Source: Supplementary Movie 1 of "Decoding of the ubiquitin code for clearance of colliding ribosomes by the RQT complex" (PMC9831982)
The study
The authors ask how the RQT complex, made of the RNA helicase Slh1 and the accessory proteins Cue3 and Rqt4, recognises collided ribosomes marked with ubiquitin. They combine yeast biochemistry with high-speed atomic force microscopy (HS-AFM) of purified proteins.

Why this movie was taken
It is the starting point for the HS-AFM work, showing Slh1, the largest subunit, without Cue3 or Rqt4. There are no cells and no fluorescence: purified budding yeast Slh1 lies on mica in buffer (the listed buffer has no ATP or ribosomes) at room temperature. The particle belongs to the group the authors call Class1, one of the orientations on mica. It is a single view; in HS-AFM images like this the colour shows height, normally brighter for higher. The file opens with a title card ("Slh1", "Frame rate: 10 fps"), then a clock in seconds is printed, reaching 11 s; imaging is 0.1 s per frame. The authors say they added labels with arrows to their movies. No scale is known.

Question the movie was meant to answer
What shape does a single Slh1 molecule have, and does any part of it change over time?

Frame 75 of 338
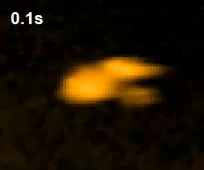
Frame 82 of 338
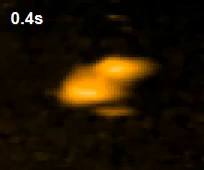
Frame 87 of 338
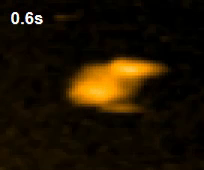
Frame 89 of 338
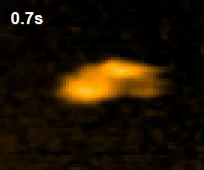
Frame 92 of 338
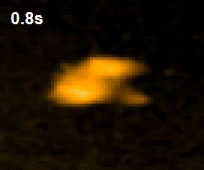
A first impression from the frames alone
A small N-terminal lobe moves around a helicase body that stays joined, without listed ATP or partners. Seen: the lobe moves from beside the tapering end (0-0.1 s) to the flank (0.4, 0.6 s) and back (0.7 s), and later to the far end of the larger part (1.4, 1.7, 10.5 s), often by several nm per image while the two-peaked body moves much less. Repeated returns argue against detachment. Its identity as the N-terminal part rests on the authors' label. Inference: a domain on a flexible tether moved by heat, which may help it meet Cue3, Rqt4 or a ribosome; that function is not tested here. The answer is probably close to what the authors wanted to show, so the novelty is limited, but it is the main result.

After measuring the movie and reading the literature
Tail end of a ribosome-rescue helicase swings around
In one yeast Slh1 molecule a small knob shifts by several nanometres between images along one side of a steadier body, and the authors had already reported it and identified it as the protein's N-terminal end by deleting that end.

Slh1 is the motor of the yeast complex that splits collided ribosomes. Here one purified molecule lies on mica as two joined bumps with a small, lower knob beside them. The first reader said the knob wanders along one side of a steadier body. That is correct. Why it moves, and what the motion is for, cannot be tested in these files: tip force, scan angle and frame rate were not varied, and there is one molecule.

After removing repeated frames, 110 images remain. A blob reaching at least 2 nm beyond the body lies in the claimed sector in 90 of 110 and on the opposite side in 2. Leaving out the tip side, where scanning tails confuse matters, 51 of 110 remain. The median jump is 4.2 nm per 0.1 s, against 0.5-1 nm for the two body peaks. Jumps are equal along both scan axes, while edge jitter and streaks in the truncated protein favour the fast axis. That argues against the tip as main driver but does not exclude a share. The lobe's short memory (gone by 0.3 s) is weak evidence, since residuals in the truncated protein also show some and the Class2 knob shows none.

The key test is the paper's own deletion. Slh1 lacking residues 3-217 shows a blob in the sector in 5% of 131 images, against 68% of 110 for full length. Two points weaken it: counted all round, the truncated molecule still gives 39% through jitter and streaks, and its body looks 2.5 times larger, as with a blunter tip. Blunting the full-length movie to that size lowers its rate to 39%, still far above 5%. The loss is real in this pair of molecules, though less clean than 'completely disappeared'. A similar knob appears in the second orientation in 54 of 118 images.

So the knob is very probably the tethered N-terminal region; thermal motion is inferred from the lack of listed ATP, and partner search is untested.

The source paper states this, labels it in Figs 3c, 3l and 4a, and shows the deletion in Fig. 3e, after a reviewer asked. Cryo-EM leaves the segment unmodelled. Only my numbers are additional.

One lead: with Cue3, a blob stays below the body in 135 of 140 images against 31 of 110 without. It still shifts over seconds, its identity is untested, and there is one molecule each. The human homologue's N-terminal region binds the Cue3 homologue, so restriction is plausible, no more.

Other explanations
(1) Tip- or scan-driven motion as the main cause, about 0.15. For: lobe cut into streaks, rightward tails, force not varied. Against: steps equal along the scan axes (2.64 v 2.59 nm), whereas ∆N residuals, which are edge jitter and streaks, are biased to the fast axis (5.4 v 2.8 nm); one-sided sector. Memory does not discriminate, as ∆N residuals show it too. Some tip contribution cannot be excluded. (2) Loose contaminant or detached fragment, about 0.03. For: often a dark gap to the body. Against: 90 v 2 of 110 images; loss in ∆N. (3) Another flexible part of Slh1, about 0.05. For: single ∆N molecule with a larger apparent body. Against: ∆N loss, blunting test; cryo-EM models all Slh1 except its N-terminus. (4) Slow reshaping of the body: upper-peak brightness drifts over about 1 s but does not correlate with lobe volume (-0.02) or reach (-0.04); rejected. Identity rivals and the driver rival are separate questions, so these do not sum to one.

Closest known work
Nearest: PMC9831982 (source, opened): same molecule, observation, and identity by deletion; left as new are only my lobe numbers from one molecule. PMC9938168 (opened): ribosome-bound RQT cryo-EM, Slh1 modelled except the N-terminus; static, on ribosomes. PMC7608686 (opened): human ASCC3 N-terminal region (1-400) binds ASCC2, the Cue3 homologue, while the helicase region does not; residues 1-207 form a helical domain with extended arms; no real-time motion. It also describes the related Brr2 N-terminal region: folded domains on disordered linkers that can fold back on the helicase. PMC10076317 (opened): says N-terminal regions of ASCC3 and SNRNP200 can auto-inhibit; its structure is helicase region with TRIP4. PMC9723800 (title and abstract only): HS-AFM of Twinkle helicase with an important N-terminal domain.

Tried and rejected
First residual detector counted the body rim in every image, ∆N included; discarded. Whole-circle detector fires in 63% of ∆N images, mostly upper edge and trailing side; hence the sector comparison and blunted-tip positive control. Memory time as evidence for a tether: dropped, as ∆N residuals also show it and the Class2 knob does not. Lobe hiding on a bright upper peak: no correlation. Scan-axis bias of lobe steps: none. Slow brightness change of the upper peak not pursued; display scaling and scan tails confound it.

